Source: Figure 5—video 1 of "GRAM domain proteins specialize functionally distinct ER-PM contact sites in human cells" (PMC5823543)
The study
The authors express fluorescently tagged GRAMD1a and GRAMD2a, proteins anchored in the endoplasmic reticulum (ER) membrane, in cultured mammalian cells and ask where they sit and what they do, including in calcium handling.

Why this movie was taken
It follows GRAMD2a together with STIM1, an ER membrane protein that senses calcium inside the ER, while ER calcium is emptied. One live COS7 cell expresses GRAMD2a-eGFP (green) and mCherry-STIM1 (red), shown merged in a single panel. The cell also carries a blue ER marker (BFP-Sec61β), not evident in this merge. It is in calcium-free Ringer's solution; 1 µM thapsigargin, which blocks the ER calcium pump, is added 30 s after imaging starts. The methods also describe adding 2 mM calcium 100 s after thapsigargin. Spinning disk confocal; the interval is given as both 5 s and 10 s, so the timing of the 251 frames is uncertain. No clock or scale bar is visible in the first and last frames.

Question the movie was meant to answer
How are GRAMD2a and STIM1 distributed, alone and relative to each other, before and after thapsigargin?

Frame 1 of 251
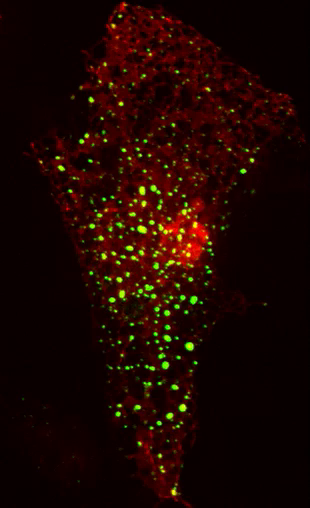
The cell's ER calcium store is probably still full, with GRAMD2a already concentrated at what are probably ER–plasma membrane contacts while most STIM1 remains spread through the ER. The ER stores calcium by pumping it in through SERCA against a steady leak. STIM1 spans the ER membrane and reads the store with a luminal calcium-binding domain. From other work, losing that calcium makes STIM1 oligomerise and gather where the ER lies close to the plasma membrane, where it opens Orai channels to let calcium in. GRAMD2a, also anchored in the ER, is thought to reach across such contacts by binding plasma membrane phosphoinositides through its GRAM domain.

Here GRAMD2a forms many discrete patches of varied size, densest in the cell's middle and narrow end; overexpression may enlarge them. STIM1 traces the ER as a peripheral network, with a dense mass probably near the nucleus. Many patches also carry STIM1 signal, especially beside that mass, but this could be local enrichment or simply overlapping ER.

Thapsigargin will block SERCA, so the leak should drain the store with no external calcium to refill it. The test is whether STIM1 then joins existing GRAMD2a patches, forms separate sites, or both, and whether GRAMD2a itself moves.

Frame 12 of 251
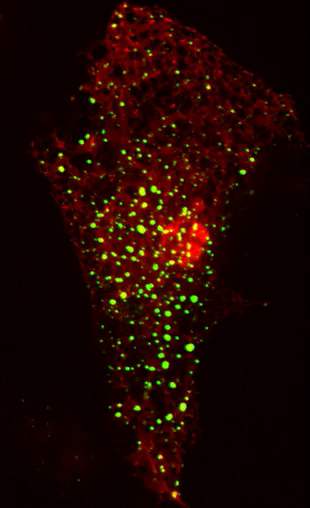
The store still looks full as far as STIM1 can report: STIM1 remains spread along the ER network and has not gathered into new puncta. This should be the resting state, because the movie holds each image for about six frames, so only 10–20 s have passed at either stated interval and thapsigargin is due at 30 s.

The ER itself is not static. Its peripheral tubules shift and rearrange, and short bright STIM1 streaks turn up in new places near the cell edge. In other work, resting STIM1 rides growing microtubule tips through EB1 and pulls ER tubules along, which could explain these streaks, though ordinary ER movement could too.

GRAMD2a patches, by contrast, keep almost the same positions and sizes while the surrounding network remodels. That supports the idea that they are anchored, probably to the plasma membrane, and that they exist without store depletion.

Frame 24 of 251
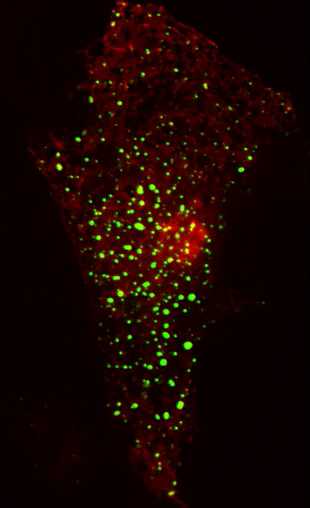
STIM1 still shows no clear response to store depletion: it remains reticular, with no new crop of puncta, and GRAMD2a keeps its existing contact-like patches. What changes, in one abrupt step at the end, is that STIM1 signal drops by roughly a fifth in the peripheral network, and also in the dense central mass, as the whole cell jumps sideways. Adding thapsigargin probably disturbed the chamber and the focus here: a movie of another cell from the same experiment jumps at the same frame, and at 10 s per image this would be about 40 s, just after the stated 30 s. STIM1 leaving the ER is a poor explanation, because activated STIM1 should concentrate into spots as the network fades.

GRAMD2a patches lose much less signal and hold their arrangement relative to one another. If the focal plane moved toward the cell's lower surface, that would fit patches lying at the plasma membrane while the STIM1 mass sits deeper.

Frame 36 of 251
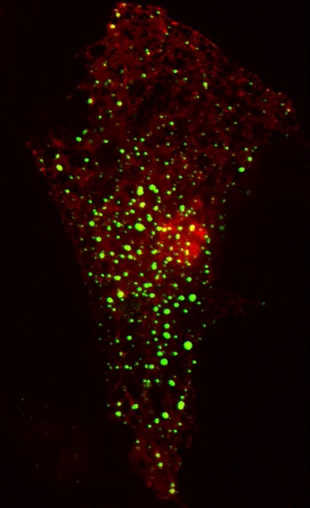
STIM1 has not yet responded to the treatment: it stays in the peripheral ER mesh and in the dense mass near the nucleus, and forms no new crop of puncta. The long STIM1 streaks along ER tubules in the broad peripheral region become shorter and fainter, leaving a finer mesh, but ordinary ER remodelling or a small focus change could do this. Fading streaks would be a weak sign of depletion anyway, because STIM1 kept binding the microtubule-tip protein EB1 after thapsigargin in other cells (PMC8602801).

GRAMD2a patches stay in place with no clear new crop, and any change in STIM1 signal at them is too slight to call recruitment.

The interval holds only about two new time points. If the jump at frame 24 marks thapsigargin addition, the drug has acted for only some 20 s at 10 s per image, so the leak would still need time to lower ER calcium enough for STIM1 to cluster.

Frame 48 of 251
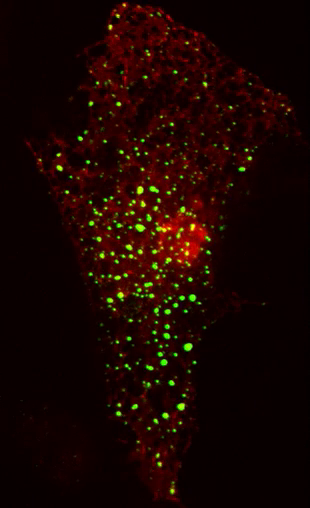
STIM1 still behaves like the sensor of a store that has not emptied far enough to trigger clustering. It stays in the peripheral ER mesh and the dense mass near the nucleus, and the mesh only rearranges, becoming somewhat coarser and patchier in the latest image. A bright linear STIM1 streak stands out again in the broad end of the cell, so such streaks come and go with ordinary ER turnover or focus rather than disappearing as the store drains.

GRAMD2a patches keep their positions and sizes, and their STIM1 signal has not risen. Many large patches in the narrow end carry little STIM1, so GRAMD2a can hold its sites without it.

Only about two new time points are included. Thapsigargin has probably been added, so this may be the lag while the leak lowers ER calcium toward STIM1's threshold.

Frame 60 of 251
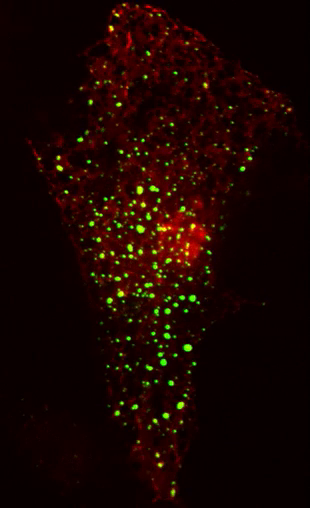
STIM1 still reports a store above its clustering threshold, since it has not gathered into new puncta and most of it remains in the ER mesh and in the dense mass near the nucleus. The changes are in ER shape. At the narrow tip, the filled-in STIM1 signal thins to a few strands, and STIM1 stands out more along the cell's side margins and in a short streak at the broad end. This is probably tubules and small sheets rearranging, or a slight focus change. Early STIM1 redistribution is possible, but it should leave compact spots that last, and these are linear.

GRAMD2a patches keep their positions and sizes, with no consistent gain of STIM1. The faint mixed spots between the broad end and the nucleus were already present, so they do not show recruitment.

Only about two new time points have passed, so this still fits a lag while calcium leaks out.

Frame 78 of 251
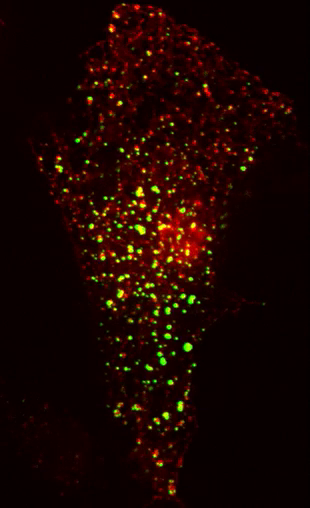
STIM1 now reports a store drained below its threshold: it is gathering from the ER mesh into compact puncta, which supports the earlier reading of a lag. Thapsigargin has probably let the leak outrun refilling, so STIM1 loses its luminal calcium, oligomerises and is trapped where ER meets plasma membrane. The first clear step is at frame 72, about 80–90 s after the probable addition if images are 10 s apart.

GRAMD2a sites are favoured from the start. STIM1 rises inside existing patches, including the large ones toward the narrow tip, which become speckled with it, and overlap between the two proteins peaks at frame 72. New STIM1 spots lie on or next to a GRAMD2a patch about four times more often than chance would give in the broad and narrow ends, yet most of those in the broad end still have no bright patch. By the latest image distinct puncta cover the cell, densely along the margins, and the mesh begins to dim. The mass near the nucleus persists, so much STIM1 is not yet recruited.

GRAMD2a patches hold their places. A few large ones partway along the narrow end still carry almost no STIM1. STIM1 thus seems to begin at many GRAMD2a contacts and at separate sites together.

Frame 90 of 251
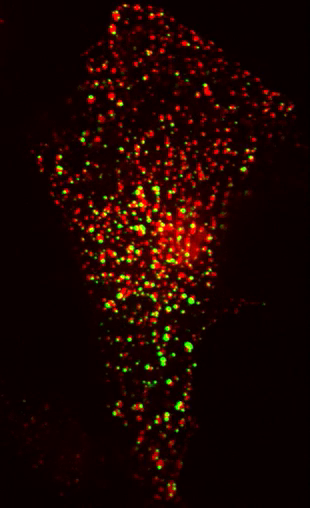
STIM1 is completing much of its move from the ER network into clusters, so the store is probably now well below the activation threshold and the response is strengthening. Over two new time points, STIM1 puncta multiply, brighten and enlarge throughout the broad end and middle, while the mesh between them almost disappears. Loss of the mesh as puncta grow fits activated STIM1 diffusing through the ER membrane and being trapped at contacts. Puncta also appear over the mass near the nucleus, which persists.

STIM1 and GRAMD2a now begin to separate within the contacts they share. Patches that were speckled with STIM1 a moment ago, most clearly the large ones toward the narrow tip, notch and break into GRAMD2a spots around a STIM1 core. The two peaks coincide at about half of GRAMD2a patches, down from about 70%, yet roughly nine in ten patches still overlap or touch a STIM1 cluster, far more than chance in the broad and narrow ends. STIM1 lies on every side of its GRAMD2a neighbours, so a fixed channel offset cannot create this pattern.

About half the STIM1 clusters in the broad end have no bright GRAMD2a nearby, and a few patches partway along the narrow end still lack much STIM1. High GRAMD2a therefore seems to favour STIM1 accumulation without being required for it, though unlabelled endogenous GRAMD2a could contribute.

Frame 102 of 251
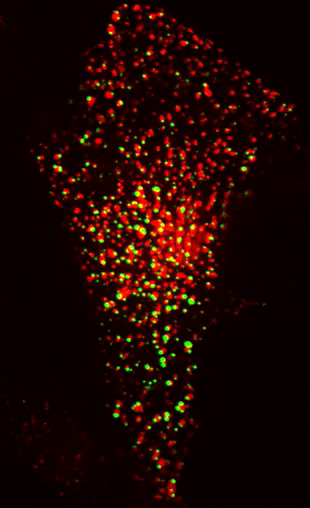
STIM1's response is shifting from forming new clusters to enlarging those it has, as expected if the store remains depleted and activated STIM1 keeps arriving from the ER. Over two new time points, most puncta in the broad end keep their positions, while those in the crowded middle thicken. Beside the nucleus, some join or lengthen into short rods, perhaps where neighbouring contacts spread along the ER and fuse. Little mesh remains to supply them, but the perinuclear mass persists, so some STIM1 is either still unrecruited or out of reach of the plasma membrane.

GRAMD2a patches do not grow with STIM1; they go on sorting out of it. Toward the narrow tip, large patches that first filled with STIM1 now sit as smaller GRAMD2a spots on the rim of STIM1 clusters. The largest patch partway along the narrow end has a STIM1 cluster against one side, and its neighbour has split into two lobes with little STIM1. This suggests the two proteins enter shared contacts and then settle into adjoining domains, possibly with STIM1 crowding GRAMD2a aside, although the second patch shows GRAMD2a can split without it.

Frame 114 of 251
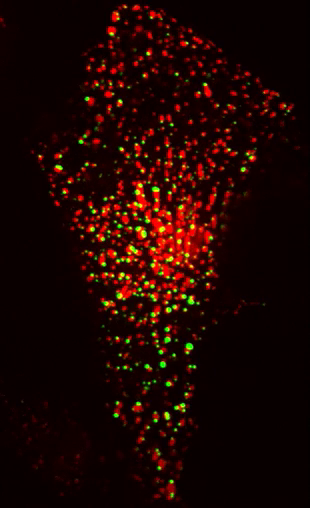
The store probably remains empty, so STIM1 stays active and its clusters mature by growing and joining rather than by spreading to new sites. Over two new time points, STIM1 clusters in the crowded middle thicken into blocks and short rods, while those in the broad end mostly hold their size and place. Growth may favour the middle because the persisting perinuclear mass is a nearby STIM1 supply, although ER lying over that mass could exaggerate it. If calcium has already been added, it has not reversed clustering, as expected while SERCA is blocked.

GRAMD2a domains can also rejoin after splitting. In the middle, two lobes beside a STIM1 cluster round up into one patch, and partway along the narrow end the two-lobed patch fuses into a single round one. The narrow-end pair is largely free of STIM1, so crowding by STIM1 cannot be the whole explanation; the contacts or the protein domains may be coalescing. Most GRAMD2a elsewhere lies off-centre on a STIM1 cluster or along its edge.

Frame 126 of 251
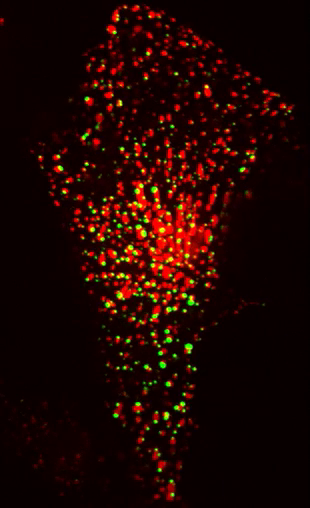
STIM1 is near a plateau, with few obvious new sites and little change in most clusters of the broad end, as expected if the store stays empty and most mobile STIM1 has already been captured. Beside the nucleus, STIM1 clusters still thicken and press together into rounder blocks over two new time points. Underlying ER still blurs their limits there.

GRAMD2a stays in compact patches that do not expand with STIM1; most sit on the rim of a STIM1 cluster or as a small spot over part of it. An elongated GRAMD2a patch left of the perinuclear mass breaks into smaller spots beside STIM1, while another at the end of a STIM1 rod rounds up. GRAMD2a domains therefore keep dividing and reshaping. STIM1-rich ER could be partitioning them, but contact remodelling alone could do the same.

A few round GRAMD2a patches partway along the narrow end still carry little STIM1, but nearer the tip, former large patches now border STIM1 clusters. Prolonged depletion has therefore brought STIM1 to most, though not all, GRAMD2a sites.

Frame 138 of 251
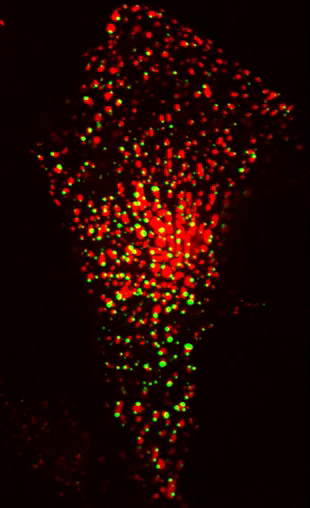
STIM1 remains in its depleted-store state and is close to steady across most of the cell, so any calcium added by now has not refilled the store enough to release it. Over two new time points, clusters in the broad end barely change. Growth is confined mainly to the crowded middle, where STIM1 clusters beside the nucleus thicken and merge into larger blocks, probably by contact expansion or fusion as the last mobile STIM1 arrives.

GRAMD2a keeps changing shape along STIM1 borders. At the edge of the middle facing the broad end, a round patch flattens again into a cap on the end of a STIM1 rod. It had a similar flat form at frames 108–114 before rounding, so this looks like a domain fluctuating at the contact's edge rather than one being steadily pushed out by STIM1. Near the side margin, two GRAMD2a patches that had drawn together into one elongated shape come apart, with little STIM1 growth beside them, so GRAMD2a domains also touch and separate independently.

Partway along the narrow end, a few round GRAMD2a patches still carry little STIM1.

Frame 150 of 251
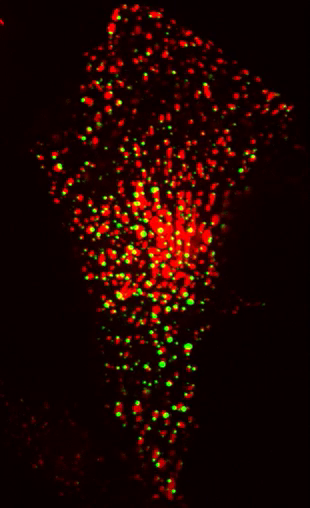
STIM1 has almost reached a steady state, as expected if SERCA remains blocked and the store stays empty. Over about two new time points, its clusters in the broad end and along the margins largely hold their places, and the ER mesh does not return, so there is still no sign of refilling. Beside the nucleus, neighbouring STIM1 blocks become slightly harder to tell apart, which suggests slow fusion or spreading of contacts rather than fresh recruitment, although the underlying ER mass blurs their borders.

GRAMD2a also keeps its overall pattern: compact spots on the edges or over parts of STIM1 clusters. The GRAMD2a cap on the STIM1 rod facing the broad end relaxes back into a rounder patch while the rod stays thick, so its shape changes both ways without STIM1 steadily displacing it. Partway along the narrow end, the largest GRAMD2a patch has STIM1 against one side and a few round patches remain STIM1-poor, while nearer the tip GRAMD2a spots flank large STIM1 clusters. The two proteins can apparently hold adjoining domains stably.

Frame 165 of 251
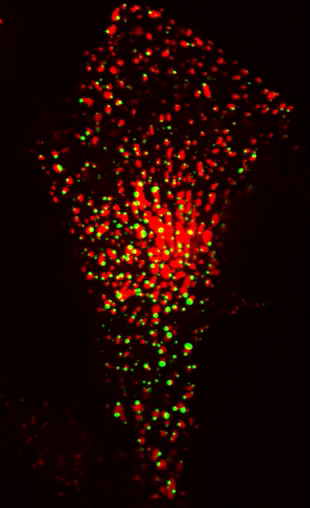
STIM1 stays locked in its depleted-store pattern. Its clusters persist across the cell and no ER mesh returns, so the store has probably not refilled, as expected with SERCA blocked. Some STIM1 clusters in the broad end look slightly smaller or fainter, but without a returning mesh, bleaching or a small focus shift explains this better than release.

Beside the nucleus, a STIM1 rod facing the broad end widens into a wedge in one step, then holds that shape, and the neighbouring blocks stay crowded together. Local contact expansion or fusion therefore continues after recruitment elsewhere has levelled off. GRAMD2a persists as beads along the wedge's border rather than spreading over it or disappearing. That supports STIM1 growing next to GRAMD2a domains within shared or adjoining contacts, with no need for it to displace them.

In the narrow end, GRAMD2a spots likewise flank the larger STIM1 clusters near the tip, while only a few round patches farther up remain STIM1-poor.

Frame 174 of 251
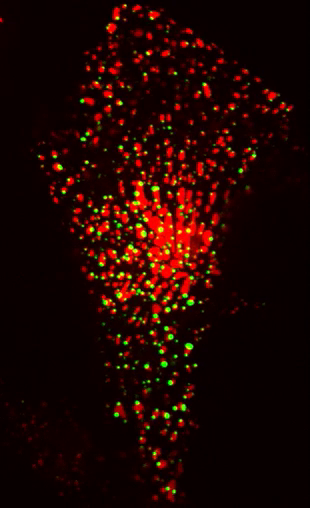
STIM1 is still locked in its depleted-store pattern, and the only continuing change is contact remodelling beside the nucleus. Across roughly two new time points, STIM1 clusters in the broad end and along the margins stay in place and no ER mesh returns, so SERCA block is probably still preventing refilling.

Over the perinuclear mass, STIM1 rods pointing toward the broad end thicken early in the interval and then hold. Blocks next to them become more solid, with sharper gaps between them. Their near-parallel alignment suggests contacts spreading along ER tubules, perhaps ones that follow microtubules, although neither is visible here.

Several small GRAMD2a spots over the STIM1 blocks grow fainter in the latest step, while the larger spots and the beads along the wedge persist. That could be local displacement, but the small spots are close to the level where a slight focus change or bright STIM1 signal could hide them. In the narrow end, GRAMD2a spots continue to flank STIM1 clusters, and only a few round patches lack STIM1.

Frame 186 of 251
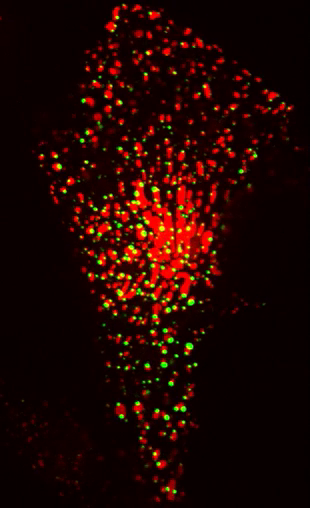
STIM1 remains locked in its depleted-store pattern. Over about two new time points its clusters in the broad end and along the margins stay put and no ER mesh returns, so the store has probably not refilled.

Contact remodelling continues beside the nucleus. On the side facing the narrow end, a curved STIM1 cluster thickens into a fuller hook and nearby STIM1 spots join into a short rod, while the parallel rods on the opposite side largely hold. This probably reflects existing STIM1 domains spreading or fusing along the ER, rather than a new wave of recruitment.

Small GRAMD2a spots among those parallel rods brighten again, so focus or masking by bright STIM1 explains their fading better than displacement. GRAMD2a still rearranges: over the perinuclear mass, two neighbouring spots run together into one elongated patch. In the narrow end, GRAMD2a spots stay at the edges of STIM1 clusters and a few round patches remain STIM1-poor.

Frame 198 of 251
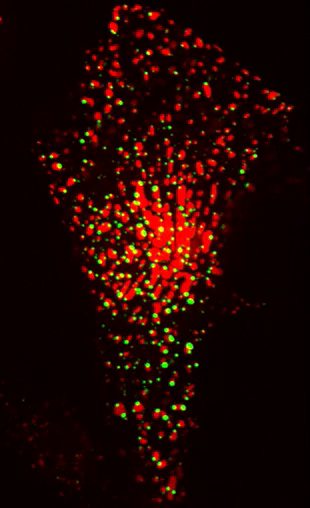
STIM1 still reports an unfilled store: over two new time points its clusters in the broad end and along the margins persist and no ER mesh reappears. If calcium has been added by now, it has not released STIM1, as expected with SERCA blocked.

Beside the nucleus, the STIM1 hook facing the narrow end keeps its bend, with its curved arm thinning and filling slightly from one time point to the next, while nearby blocks pack closer. The contact is therefore maintained, with only small shifts of the ER or focus at its edges.

Over the perinuclear mass, an elongated GRAMD2a patch tightens into a rounder spot and keeps that form, again without spreading across the STIM1 around it. In the narrow end, GRAMD2a spots still sit against STIM1 clusters, while a few round patches carry little STIM1. The two proteins still hold largely separate, adjoining domains.

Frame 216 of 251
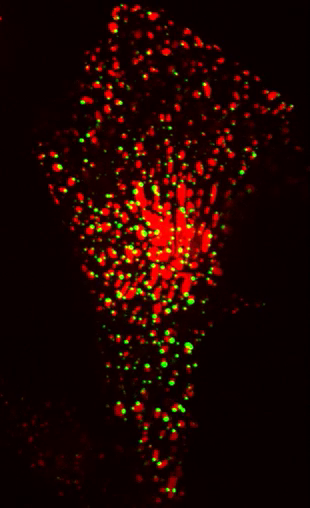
STIM1 still reports an unfilled store, with recruitment at a plateau. Over roughly two or three new time points its clusters in the broad end and along the margins keep their places and no ER mesh returns, as expected while SERCA stays blocked.

Beside the nucleus, the STIM1 hook facing the narrow end keeps its shape, and nearby STIM1 blocks remain tightly packed, with no clear further growth.

The clearest local changes are in GRAMD2a. A round patch at the end of a STIM1 rod facing the broad end holds its shape, then stretches along the rod in the latest step; it may be deforming as the contact reshapes, or a neighbouring spot may have joined it. Toward the narrow tip, spots that flanked a STIM1 cluster on opposite sides draw into a short chain along it. Most other GRAMD2a stays in compact spots on or beside STIM1, with a few STIM1-poor patches in the narrow end, so the two proteins still hold distinct, often adjoining domains.

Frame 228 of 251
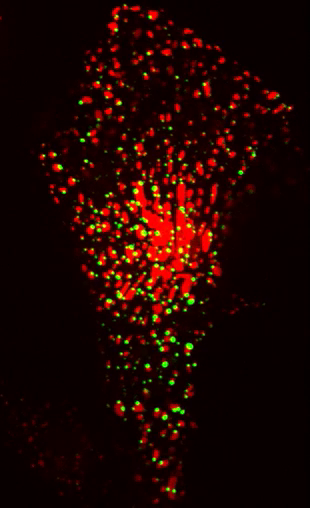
STIM1 still reports an unfilled store: over about two new time points its clusters in the broad end and along the margins keep their places and no ER mesh returns. Beside the nucleus, the STIM1 rods, hook and packed blocks persist with only small changes at their borders, so the contacts are being maintained rather than extended.

GRAMD2a again provides the clearest local change. The patch that had stretched along a STIM1 rod facing the broad end first resolves into a round spot at the rod's end with a smaller spot beside it, and then stays that way. The stretch was therefore probably a brief deformation, or two neighbouring domains touching, rather than GRAMD2a spreading into STIM1 territory.

Several narrow-end GRAMD2a patches look slightly ring-like in the latest step. That could be real patterning within a contact, but a small focus change is as likely. Most of them have a STIM1 cluster against one side, so the two proteins still hold adjoining, largely distinct domains.

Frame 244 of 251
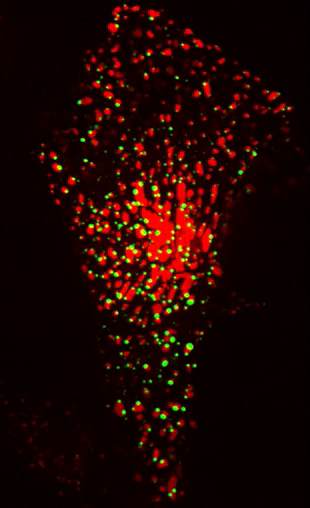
STIM1 still reports an unfilled store: over about two new time points its clusters in the broad end and along the margins keep their places, and no general ER mesh returns. With SERCA blocked, the store probably cannot recover enough calcium to release STIM1, whether or not calcium has been added outside.

Beside the nucleus, the packed STIM1 blocks hold at first, then look slightly more notched in the latest step, while the hook keeps its bend. Small ER shifts, focus or bleaching could explain the notching. True release should dissolve puncta elsewhere and refill the mesh, so it does not look like the start of recovery.

GRAMD2a stays in compact spots on or beside STIM1. Toward the narrow tip, a chain of GRAMD2a spots along one STIM1 cluster regroups into a larger spot at its edge, while a few round patches farther up carry little STIM1. Their ring-like look is less clear now, so focus explains it better than stable patterning within a contact. The two proteins therefore keep distinct, often adjoining domains during prolonged depletion.

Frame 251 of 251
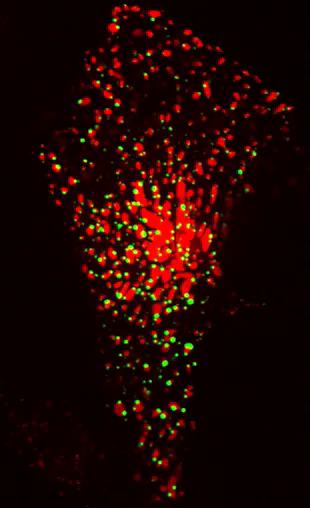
STIM1 ends the movie still in its depleted-store pattern: its clusters persist from the broad end to the narrow tip and no ER mesh returns, so SERCA block has probably kept the store from refilling. The slight notching seen beside the nucleus goes no further, which fits a small ER shift or focus change rather than release.

Only local remodelling continues. On the side of the middle away from the perinuclear mass, STIM1 fills out into an arc around a regrouped GRAMD2a patch in one early step, then holds. The largest patch partway along the narrow end also widens slightly, with its STIM1 cluster still confined to one side.

Overall, GRAMD2a occupied its sites before depletion and largely kept them, whereas STIM1 moved from ER mesh to clusters. STIM1 reached most GRAMD2a sites, overlapping them first and then settling beside them, and it also formed many clusters apart from bright GRAMD2a. GRAMD2a probably marks pre-existing contacts that STIM1 uses along with others, but this movie cannot show whether STIM1 needs GRAMD2a or how calcium entry responded.

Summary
The ER stores calcium by pumping it in through SERCA against a leak, and STIM1 senses the level inside. The movie holds images for about six frames, so it contains about 43 time points, or about 3.5 min at 5 s and 7 min at 10 s. A jump at frame 24, shared with a movie of another cell, probably marks thapsigargin addition and favours 10 s. Through frame 60, STIM1 stayed in the ER mesh and in a dense mass, probably near the nucleus, while GRAMD2a already occupied stable patches. STIM1 began to form puncta at about frame 72, some 80–90 s after the probable addition at 10 s per image. This fits a lag while the leak drained the store; from other work, STIM1 then oligomerises and is trapped where ER meets plasma membrane.

By frames 90–102 the mesh was nearly gone, and many GRAMD2a patches that had filled with STIM1 were breaking into spots around STIM1 cores. Recruitment then levelled off. Clusters coarsened slowly: broad-end puncta fell by about a quarter from frame 96 to 251 while covering the same area, and blocks fused beside the nucleus. STIM1 clusters persisted to frame 251, so the store probably never refilled. GRAMD2a largely kept its sites, with local merging, splitting and reshaping.

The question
The movie answers the distribution question well for this cell, but the mechanism only partly. Before depletion (frames 1–60), GRAMD2a sits in discrete patches and STIM1 is mostly reticular. Many patches already show a local STIM1 maximum, but channel bleed-through could produce it. As depletion begins (frames 72–78), STIM1 collects at GRAMD2a patches well above chance, and overlap peaks. It also forms other puncta, which soon make up about half of those in the broad end. From frame 84 the two separate: at frame 90 roughly nine in ten GRAMD2a patches overlap or touch STIM1, but matching peaks fall from about 70% of patches at frame 78 to about a third or fewer by frame 126. A few round patches partway along the narrow end stay STIM1-poor. GRAMD2a thus probably marks pre-existing contacts that STIM1 uses early, alongside others.

STIM1 lies on all sides of its GRAMD2a neighbours, so a fixed channel offset does not explain the adjacency. One merged, overexpressing cell cannot show whether STIM1 needs GRAMD2a, and the movie does not measure calcium or show plasma membrane contact directly.

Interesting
1. STIM1 beside the nucleus forms near-parallel rods and later blocks (from about frame 90 onward), rather than round puncta. Contacts may spread along ER tubules aligned with microtubules, or deeper ER may contribute. Disrupting microtubules blocked STIM1 trafficking to the plasma membrane but not its aggregation in other cells (PMC8602801). The shape is clear, the cause uncertain. Test with TIRF, a microtubule marker and nocodazole.

2. STIM1 first fills many GRAMD2a patches and then unmixes from them (frames 72–126), leaving GRAMD2a spots on the rims of STIM1 clusters. STIM1 may exclude GRAMD2a, or changing plasma membrane lipids may weaken its binding. Another ER protein, E-Syt1, rearranges STIM1 into rings around itself after calcium entry (PMC6408583), so sorting within contacts has a precedent. Confidence is high for the sequence and low for the cause. Test with simultaneous two-channel super-resolution imaging, PI(4,5)P2 sensors and thapsigargin without STIM1 expression.

3. A dim neighbouring cell gains STIM1 puncta at about the same time, from frame 72, with only sparse GRAMD2a signal. Clustering and its timing may not require high GRAMD2a expression. Confidence is moderate, because the signal is weak and endogenous GRAMD2a is unlabelled. Test by comparing expression levels and using GRAMD2a-knockout cells.

